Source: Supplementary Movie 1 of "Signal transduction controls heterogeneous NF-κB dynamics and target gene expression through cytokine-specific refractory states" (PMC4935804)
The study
The authors give human SK-N-AS neuroblastoma cells short pulses of the inflammatory cytokines TNFα and IL-1β at different intervals, follow NF-κB signalling in single living cells by time-lapse microscopy, and compare the cells with mathematical models.

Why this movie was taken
It tests how individual cells behave when the same pulsing protocol is repeated. The cells are the clonal C9 line, stably expressing IκBα-eGFP (green) from a bacterial artificial chromosome. IκBα is an inhibitor of NF-κB that is degraded when the pathway is activated; green brightness reports its level. TNFα is given as two pairs of pulses, 70 min apart within each pair, with a 4 h equilibration period between pairs. Single confocal field with one cell of interest at the top and one at the bottom. A red label shows TNF status (OFF in the first and last frames); the printed clock runs from 0.0 to 617.1 min. Scale bar 50 µm.

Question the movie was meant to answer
How does the IκBα-eGFP level in each cell change around each TNFα pulse, and how do the two pairs of pulses compare within each cell?

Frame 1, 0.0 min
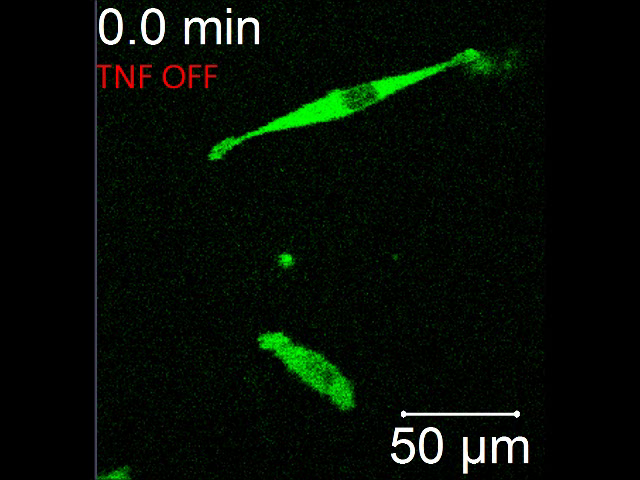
Both neuroblastoma cells are at rest before TNFα arrives, holding a full pool of IκBα-eGFP that should be keeping NF-κB inactive in the cytoplasm. In the upper, spindle-shaped cell the reporter fills the cell body and both processes but is sparse in the oval nucleus. This fits what is known from other work: IκBα shuttles through the nucleus, but export predominates, so it and the NF-κB dimers it binds sit mostly in the cytoplasm. The lower cell is dimmer, with only a faint nuclear dip, so the two cells probably start with different amounts of inhibitor, although near-saturated signal in the upper cell blurs the comparison.

When TNFα binds its receptor, the kinase IKK normally phosphorylates IκBα, which is ubiquitinated and destroyed by the proteasome within minutes. Freed NF-κB enters the nucleus and switches on genes including IκBα itself, and the new inhibitor returns NF-κB to the cytoplasm. Because the BAC carries IκBα's own regulatory sequence, the reporter should show both loss and NF-κB-driven resynthesis; NF-κB itself is unlabelled here. The paired pulses ask whether a cell can respond again after 70 min, when upstream steps may still be refractory, and whether it repeats its own pattern after 4 h of recovery.

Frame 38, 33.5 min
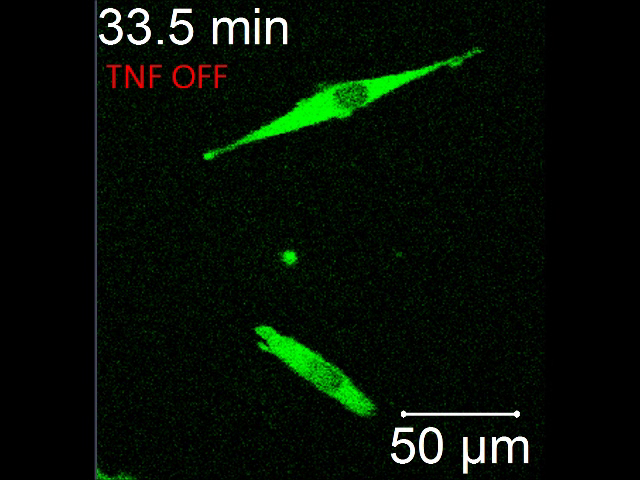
Both cells reach the first TNFα pulse with their IκBα pool intact, so the 33 min beforehand serve as a baseline with little NF-κB activation expected. The reporter stays abundant in the cytoplasm and sparse in the nucleus of each cell. The pulse is marked while the clock and image are held at 33.5 min, so this frame cannot yet show a response. Receptor binding and IKK activation would probably be under way during the pulse, with IκBα loss following over the next minutes.

The cells are nevertheless mobile. The upper cell puts out and withdraws small blebs beside its body, probably from brief actomyosin contractions, while the lower cell lengthens from about 50 to 65 µm. The lower cell also looks brighter before TNFα arrives; a change in shape or focus could explain this as well as more inhibitor, so its earlier dimness is weak evidence for a smaller starting pool.

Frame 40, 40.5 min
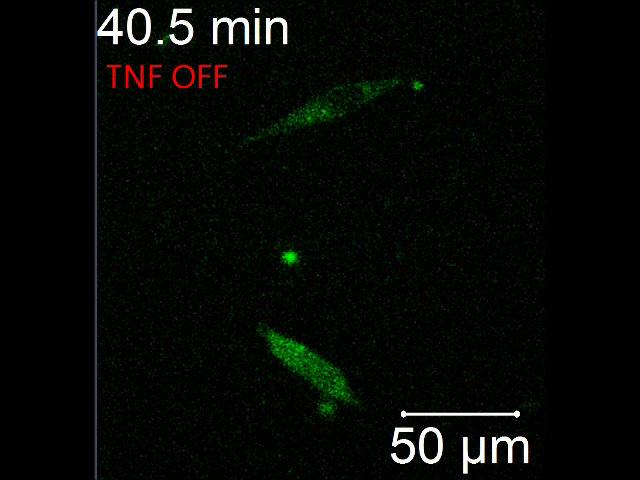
Both cells have now lost IκBα-eGFP after the first TNFα pulse, as expected if IKK has marked the inhibitor for proteasomal destruction. The upper cell drops from near-saturated to a faint, grainy cytoplasmic remnant, losing about three quarters of its mean signal. The lower cell loses a little over half, and what remains is spread almost evenly with no distinct nuclear dip. Because the upper cell was near saturation, its true loss is probably even larger than it looks. The two cells therefore differ in speed or extent of degradation, perhaps through different receptor or IKK activity.

The loss falls within 7 min on the clock, quick even for TNFα, so a focus shift during the pulse may add to it. The bright particle between the cells dims only by about a sixth, however, and the baseline showed no steady bleaching, so degradation explains most of the drop. Reporter can now be followed along only about 73 µm of an upper cell that spanned about 128 µm before the pulse; its thin processes may have withdrawn or simply fallen below detection. Freed NF-κB is presumably entering the nuclei, but it is unlabelled.

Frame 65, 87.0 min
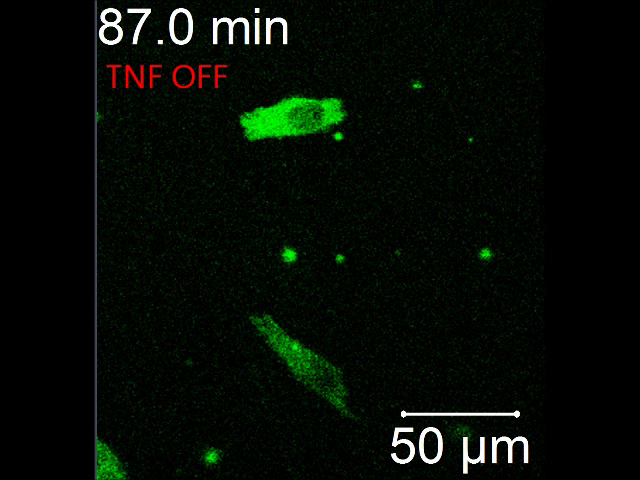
Both cells are rebuilding their IκBα pool after TNFα was removed, but at very different rates. Degradation first ran on past 40.5 min: the upper cell almost vanishes by about 44-54 min and the lower cell bottoms out around 54-64 min, so the lower cell's higher level at 40.5 min partly reflected slower loss. The upper cell then refills from about 60-64 min, accelerating to near saturation by 87 min, with the nucleus still dimmer than the cytoplasm. The lower cell recovers only modestly.

The delay fits NF-κB-driven transcription of the reporter, then translation and eGFP maturation. Stronger NF-κB activation in the upper cell probably drives its faster return; weaker induction or lingering degradation could hold back the lower one.

The upper cell also collapses. Its reporter-filled body, about 73 µm long at 40.5 min, is a compact patch of about 30 µm by 43.8 min, then spreads again to about 48 µm by 80 min. The refill thus takes place while the cell re-extends, so compaction cannot produce it, and the steady particle between the cells argues against a general imaging gain. Its long processes do not reappear as the signal returns, so they probably withdrew, perhaps by actomyosin contraction, rather than merely fading below detection.

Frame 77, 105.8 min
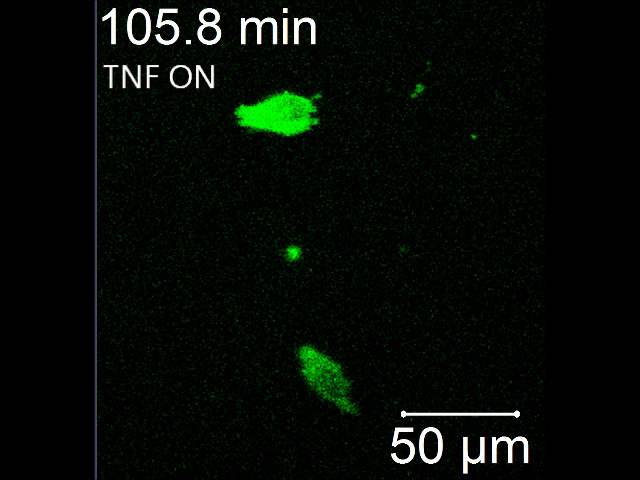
Both cells keep restocking IκBα-eGFP and meet the second TNFα pulse with no sign yet of renewed degradation. In the upper cell the reporter now also rises in the nucleus, so its contrast with the near-saturated cytoplasm fades. This fits, from other work, newly made IκBα entering the nucleus to pull NF-κB off DNA and export it [PMC5106790], although a thicker, more compact cell would also blur the nuclear boundary.

The lower cell brightens only slightly up to 98.7 min. By 105.8 min it has abruptly shortened from about 65 to 40 µm, so its extra brightness probably owes more to compaction than to new synthesis. The upper cell shortens in the same 7 min gap, from about 48 to 40 µm. Shared contraction just as the pulse begins suggests that fluid exchange, or TNFα itself, disturbed adhesion in both cells, and loose particles and the neighbouring cell disappear in the same gap.

The two cells thus enter this pulse with unequal inhibitor pools. Because the pulse is marked on a held image, this frame cannot show whether either cell is refractory.

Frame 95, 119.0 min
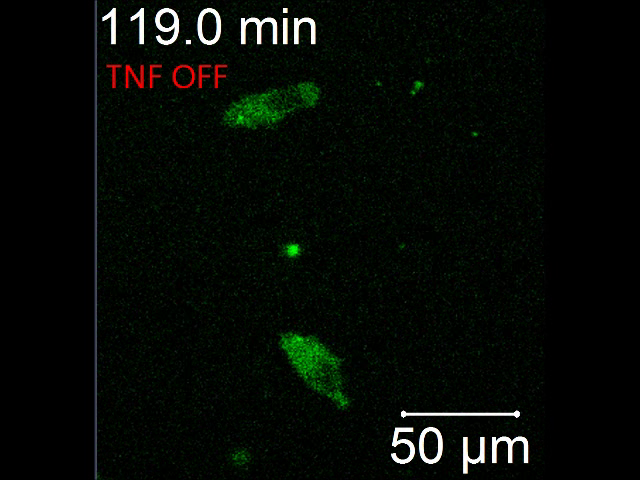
The two cells now part ways: the upper cell answers the second TNFα pulse with a fresh round of IκBα destruction, while the lower cell shows no clear response. In the upper cell the reporter is still abundant at 109.1 min, and the nucleus stands out again as a dim oval. The cytoplasm then drains by 119.0 min to a grainy remnant, too large a loss for the cell's modest lengthening from about 37 to 46 µm to explain, and the particle between the cells dims far less. Loss looks slower than after pulse one, when the cell was already faint at 7 min, perhaps because IKK is weaker or continuing synthesis partly offsets degradation. The cell is also more compact and more saturated than before pulse one, which could hide an early fall.

The lower cell keeps about the same reporter level, within about a tenth once brightness shifts shared with the particle are allowed for, although it dimmed by more than half within 7 min of pulse one. Its earlier rise has nevertheless paused. It may be refractory, with IKK not yet reset or held back by feedback such as A20; in other cells such desensitisation lasts about 60-100 min after TNF [PMC5572400]. Slow degradation balanced by synthesis would look similar. Its remaining IκBα should limit NF-κB release.

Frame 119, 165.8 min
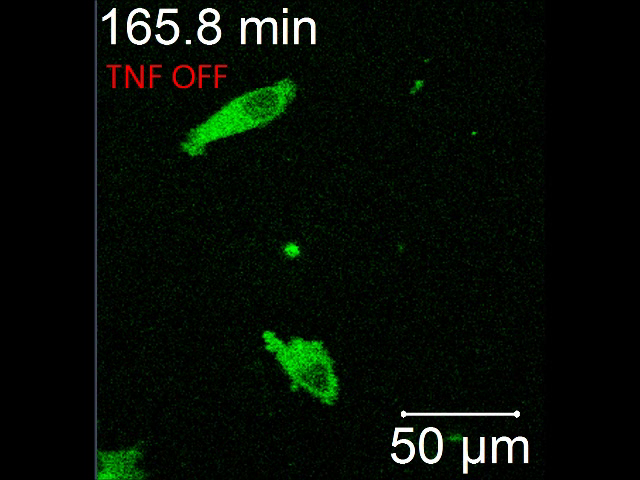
The upper cell completes a second cycle of IκBα loss and recovery, while the lower cell accumulates inhibitor without a clear dip. In the upper cell, degradation slightly outpaces synthesis until about 125.7 min, and the reporter then sits at a low level for about 20 min; this trough is shallower than after pulse one, when the reporter almost vanished. Its cytoplasm refills only from about 146-149 min and is bright by 165.8 min, leaving the nucleus distinctly dim. Apart from a brief retraction near 149 min, the cell lengthens from about 46 to 59 µm meanwhile, so compaction cannot explain the gain; renewed NF-κB-driven synthesis probably does.

The lower cell resumes its rise after about 125 min at nearly constant length and regains a nuclear dip, as expected if export again predominates. This argues against merely delayed degradation. Refractoriness with synthesis continuing from pulse one fits, but a pause of about 20 min followed by a new rise would also fit a weak response in which synthesis masked turnover.

The lower cell dims and brightens together with the particle around 155-165 min, so those swings are probably focus. The upper cell's doubling over the same minutes is much larger than the particle's change and is therefore mostly real.

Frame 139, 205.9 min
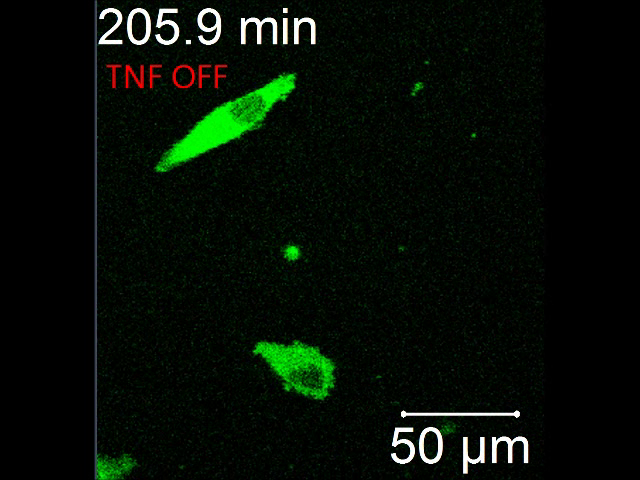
The upper cell finishes restocking IκBα-eGFP during the TNFα-free equilibration, while the lower cell has levelled off. The upper cytoplasm brightens to near saturation by about 192 min and stays there, even as the cell stretches from about 59 to 75 µm. Compaction therefore cannot explain the gain, and the steady particle and lower cell argue against a general imaging gain. Translation from NF-κB-induced IκBα mRNA probably continues to outpace turnover. The brightness this cell reached about 53 min after pulse one now takes about 66 min, a modest delay, perhaps because this round induced less transcription or because resynthesis began later. Saturation hides any overshoot.

The lower cell holds its reporter level and size, apart from a brief dimming near 176-179 min shared with the upper cell and the particle, which is probably focus. Its earlier brightening has thus lasted, making a momentary focus change a less likely cause; synthesis and turnover probably now balance.

Both nuclei remain dimmer than the cytoplasm, consistent with export predominating and, presumably, with NF-κB being held inactive again.

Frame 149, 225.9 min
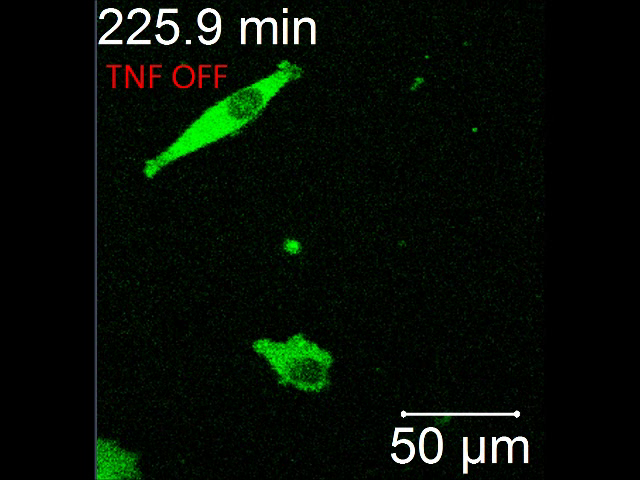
Both cells hold their restored IκBα-eGFP pools about two hours after the second pulse, so synthesis and turnover are probably close to balance as the NF-κB response winds down. The upper cytoplasm stays near saturation and may lose a little brightness, but the cell also lengthens from about 75 to 84 µm and its processes narrow, so thinning or dilution could explain that without renewed degradation. Its nucleus remains a clear dim oval, as does the lower cell's, consistent with export still predominating. The lower cell's reporter level only flickers, so its earlier gain persists.

The upper cell is mainly remodelling its ends. The process farther from the nucleus swells into a rounded tip by about 216 min, then flattens into a fainter, ragged end that stays extended. This is probably a bleb or small protrusion that spreads and adheres, and it shows the cell is still vigorous after two rounds of signalling.

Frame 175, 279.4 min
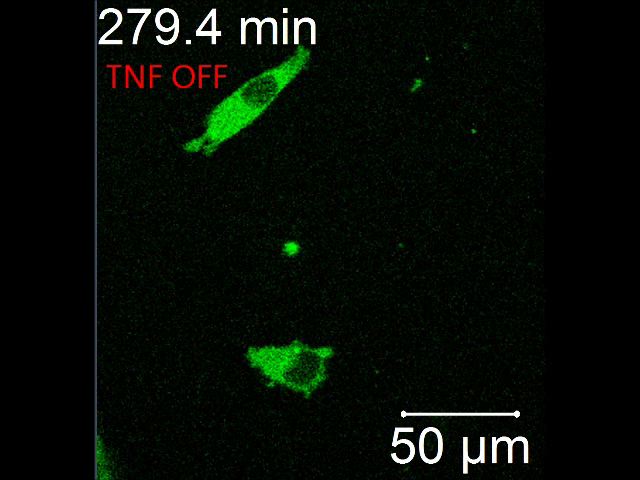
The upper cell has let its refilled IκBα-eGFP pool decline, with no TNFα present. Its cytoplasm falls gradually from near saturation to a moderate, grainy level, mostly by about 256 min, and then changes little up to 279.4 min; this is far slower than the losses after either pulse. Induced IκBα transcription is probably waning, so ordinary turnover outpaced synthesis for a time without a new burst of IKK activity.

The loss spans an abrupt shortening of the cell from about 80 to 57 µm between 236.0 and 239.3 min, before it partly re-extends to about 70 µm. This makes my earlier idea of dilution by stretching less likely, although flattening could still contribute. The retraction of the end farther from the nucleus probably reflects released adhesion and actomyosin contraction; that end then puts out new small protrusions.

The lower cell loses only a little cytoplasmic reporter, while its nucleus becomes more distinctly dim. Less free IκBα may be entering the nucleus as synthesis slows, though a shifted optical section could look similar. The steady particle argues against general bleaching.

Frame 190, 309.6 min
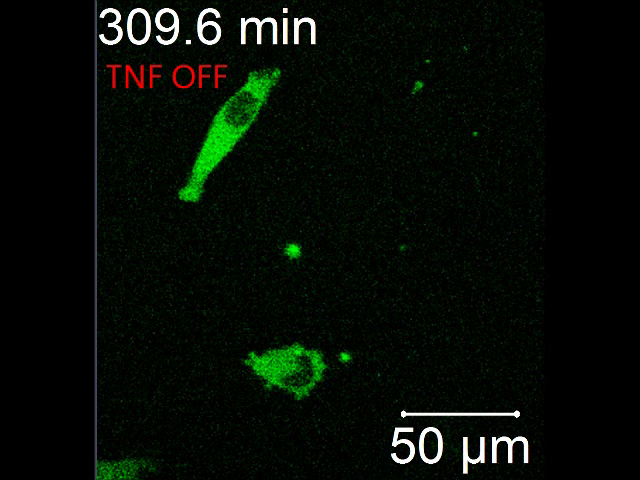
The upper cell's IκBα-eGFP pool has stopped falling appreciably, more than three hours after the second pulse. Its cytoplasm stays at about the moderate level reached by 279.4 min, with a small dip shared by both cells around 293 min that is probably focus. Synthesis and turnover may have come back into balance, now at a lower set point than the near-saturated peak.

The upper cell is meanwhile moving. Its nucleus-side end retracts abruptly between 282.8 and 289.5 min into a lobed stump, shortening the cell from about 70 to 50 µm. The opposite end narrows into a process with a small foot that keeps advancing, restoring about 70 µm by 309.6 min. The nucleus shifts roughly 10 µm the same way, so this is probably adhesion at the front with actomyosin-driven release of the rear. The reporter does not brighten clearly during the shortening, so shape alone does not set its level.

The lower cell keeps its reporter and dim nucleus with little net movement.

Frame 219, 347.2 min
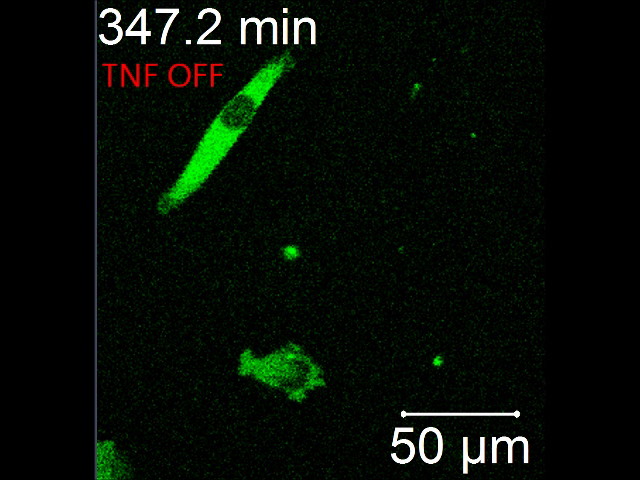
The upper cell regains part of its IκBα-eGFP pool before the third TNFα pulse, so the lower balance I inferred at 309.6 min did not hold. Reporter summed over the visible cell climbs gradually by about a third, first as the cell stretches from about 70 to 88 µm by 326 min and then as its cytoplasm brightens slightly after about 333 min, while the nucleus stays a sharp dim oval. Parts of the cytoplasm are again near saturation by 347.2 min, but the level stays below the peak after pulse two. Stretching alone should dilute the reporter, so some residual NF-κB activity may be driving new synthesis, as in a damped oscillation. However, a single optical section could also capture more of a flattening or refocused spindle, so this rise is modest evidence.

Both ends of that cell advance while the nucleus moves little, so directed migration has given way to two-ended spreading.

The lower cell keeps its size and is at most slightly dimmer, with a blurred nuclear boundary; this is probably an optical-section shift, though modest turnover is possible.

The two cells thus meet the pulse, about 4 h after the second, with unequal pools. The image is held during TNFα exposure, so no response can be judged yet.

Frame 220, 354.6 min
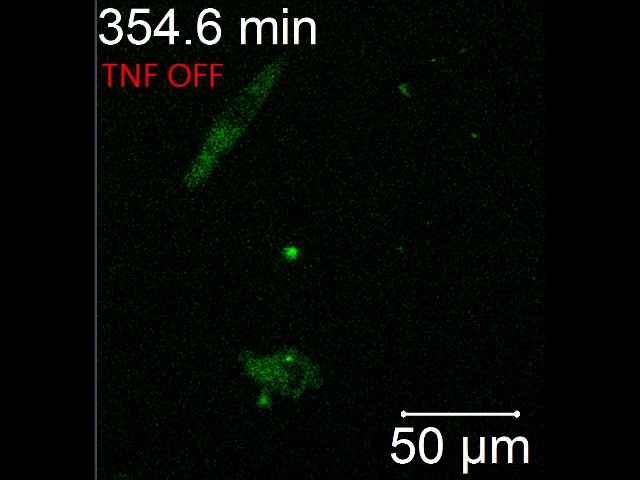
Both cells destroy IκBα-eGFP again within about 7 min of the third TNFα pulse, so the lower cell, which gave no clear response to pulse two, has regained responsiveness. The upper cell falls from near saturation to a faint, grainy remnant with a barely distinct nucleus, losing about 70% of its mean signal. It also shortens from about 90 to 72 µm as the end farther from the nucleus apparently withdraws, which should concentrate the reporter, so dilution cannot explain the loss. The lower cell loses about half its signal at similar size, keeps proportionally more inhibitor and puts out a small protrusion.

These losses nearly match each cell's response at the same delay after pulse one, about three quarters and a little over half, suggesting that its sensitivity persists through the 4 h recovery. IKK has probably reset as feedback inhibitors such as A20 declined, supporting temporary desensitisation at pulse two. The particle dims only by about a fifth, so focus or imaging changes explain a minor part of the drop. Freed NF-κB is presumably entering the nuclei, but remains unseen.

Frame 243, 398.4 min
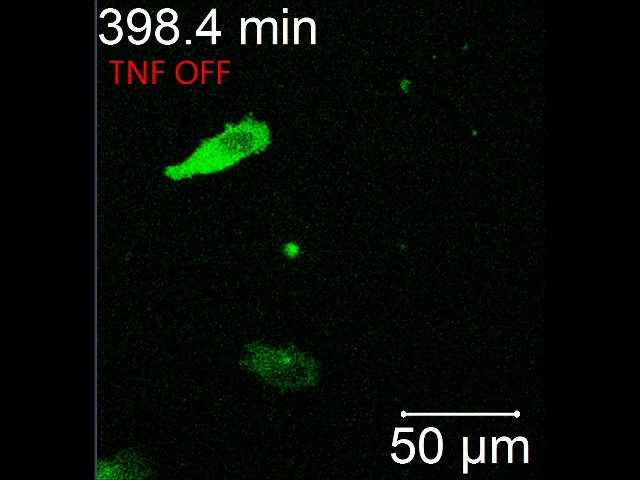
Both cells complete a third round of IκBα degradation and begin resynthesis, each largely repeating its behaviour after pulse one. Inhibitor loss runs on after TNFα removal, leaving both cells faintest around 361-375 min. The upper cell then starts refilling by about 378 min and accelerates to near saturation by 398.4 min, 51 min after the pulse, with its nucleus again a dim oval. Pulse one gave a similar rebound at about 53 min. The lower cell regains only a modest, grainy pool.

The upper cell also repeats its contraction, shortening from about 72 to 44 µm by 361 min, although less severely than the collapse after pulse one. Its length is about 50 µm and nearly steady through the main rise. Renewed NF-κB-driven synthesis therefore explains the refill better than compaction, and the steady particle argues against an imaging gain.

The repeat suggests that each cell's rebound reflects persistent differences, perhaps in NF-κB abundance or transcriptional capacity, and that 4 h largely resets the pathway. A third cell brightens at the field edge, but movement into view could explain that.

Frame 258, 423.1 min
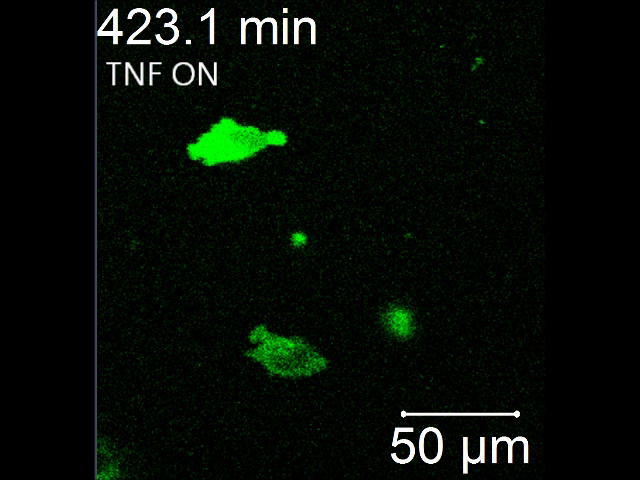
Both cells carry their third recovery into the fourth TNFα pulse, and neither shows clear IκBα loss yet. The upper cell keeps adding reporter until its cytoplasm saturates, and by 419.7 min the nucleus is also bright and poorly outlined, much as it was before pulse two. New IκBα is probably entering the nucleus to retrieve NF-κB, though a thicker cell would look similar. The lower cell roughly doubles its brightness by 412.5 min at a steady length just under 40 µm, so resynthesis fits better than the compaction that clouded its first recovery; it then stays level to 423.1 min. Relative to the particle, it meets this pulse with about as much reporter as it had at pulse two.

By 423.1 min, about 3 min on the clock after the pulse was first marked, the upper cell remains saturated. It has contracted from about 55 to 45 µm with rounded ends, as it also did around the earlier pulses, which could mask an early loss. It also kept abundant reporter at this delay after pulse two, so this is too early to call either cell refractory.

The blurred body newly beside the lower cell is probably a floating cell or debris carried in by fluid exchange.

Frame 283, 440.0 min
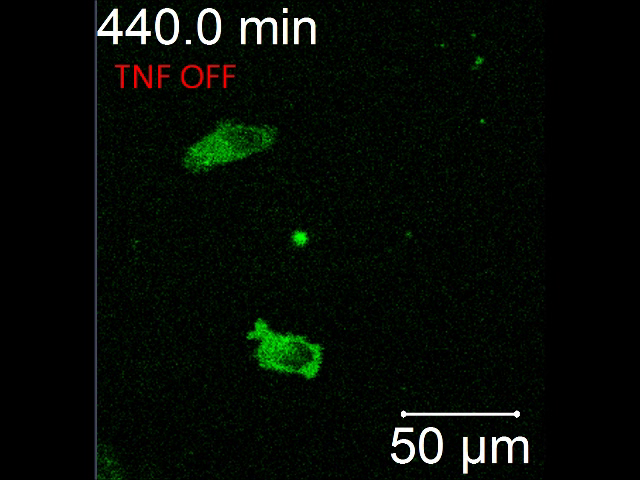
The fourth pulse splits the cells as the second did: the upper cell degrades IκBα-eGFP, while the lower cell shows no net loss. The upper cytoplasm is still largely saturated at 426.5 min, about 7 min after the pulse was first marked, when it was already faint following pulses one and three. It then drains to a grainy level by 433.2 min and further by 440.0 min, and the nucleus returns as a dim oval. Its length holds near 43 µm and the particle changes far less, so degradation best explains the loss. The repeated lag at the second pulse of a pair suggests IKK is only partly reset after 70 min, or that synthesis induced by the preceding pulse offsets early destruction. A fuller, more saturated pool in a compact cell could also hide the first part of the fall.

The lower cell stays level until about 437 min, then brightens by 440.0 min and regains a distinct nuclear dip. It changes little in length, though focus may contribute to the step. Its second failure to lose reporter strengthens the case for desensitisation lasting beyond 70 min in this cell and relieved within 4 h. As after pulse two, however, the rise pauses around the pulse before resuming, so degradation masked by synthesis remains possible.

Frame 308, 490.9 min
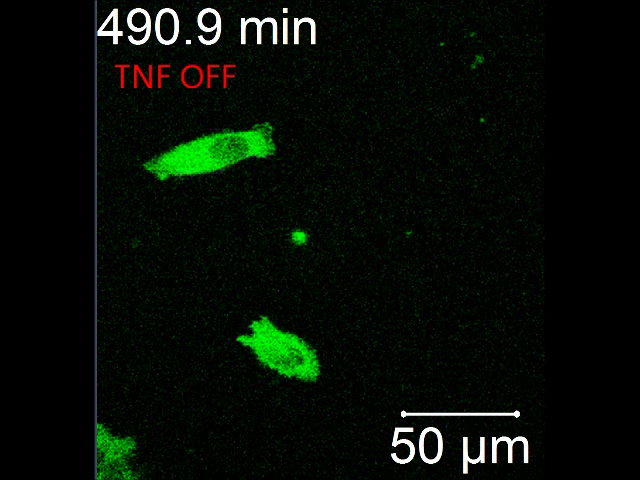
The upper cell completes its fourth cycle of IκBα loss and resynthesis, while the lower cell goes on accumulating inhibitor without a dip. In the upper cell, degradation outpaces synthesis well beyond 440.0 min, leaving only a faint remnant with a poorly outlined nucleus around 457-464 min. This trough is reached later than after pulse two but is about as deep, so both second pulses of a pair leave the cell with more reporter than the first pulses did.

Its cytoplasm then starts refilling by about 467-474 min and is near saturation by 490.9 min, with the nucleus again a dim oval. The cell lengthens from about 43 to 60 µm and the particle stays steady, so renewed NF-κB-driven synthesis best explains the gain. It takes about 69 min from the pulse to reach the brightness seen 51-53 min after pulses one and three, and about 66 min after pulse two.

The lower cell brightens gradually at nearly constant size, by close to half. Refractoriness with synthesis continuing from pulse three fits, but so steady a gain would also fit fresh NF-κB-driven synthesis after a weak, masked response. The third cell also brightens as more of it enters the field.

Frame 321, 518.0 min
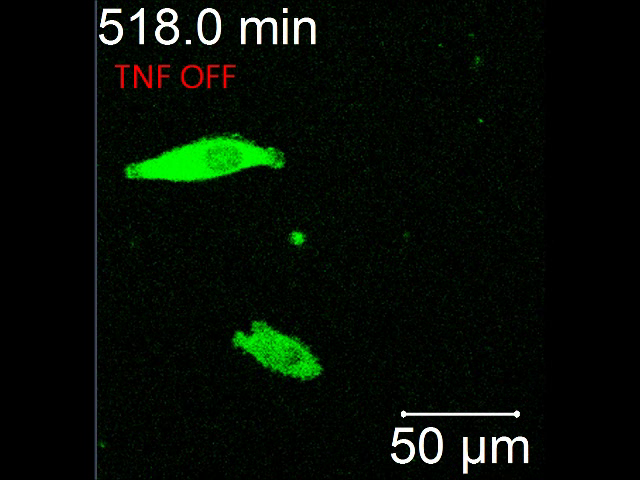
The upper cell is still adding IκBα-eGFP almost 100 min after the fourth pulse, while the lower cell's accumulation has ended. The upper cytoplasm brightens steadily until most of it saturates by about 508-511 min, even as the cell lengthens from about 60 to 71 µm, so compaction cannot explain the gain. Translation of NF-κB-induced mRNA probably still outpaces turnover. The pool approaches its plateau about 90 min after the pulse, much like that after pulse two. Its nucleus stays a dim oval, consistent with continued export.

The lower cell becomes slightly dimmer and grainier at similar size, with a softer nuclear dip. Waning synthesis could cause this, but the particle dims by a similar fraction, so focus probably explains most of it.

The upper cell's broad nucleus-side end splits into two protrusions around 504 min; one is lost and the other persists as a narrow process, probably reflecting selective adhesion. The third cell leaves the field.

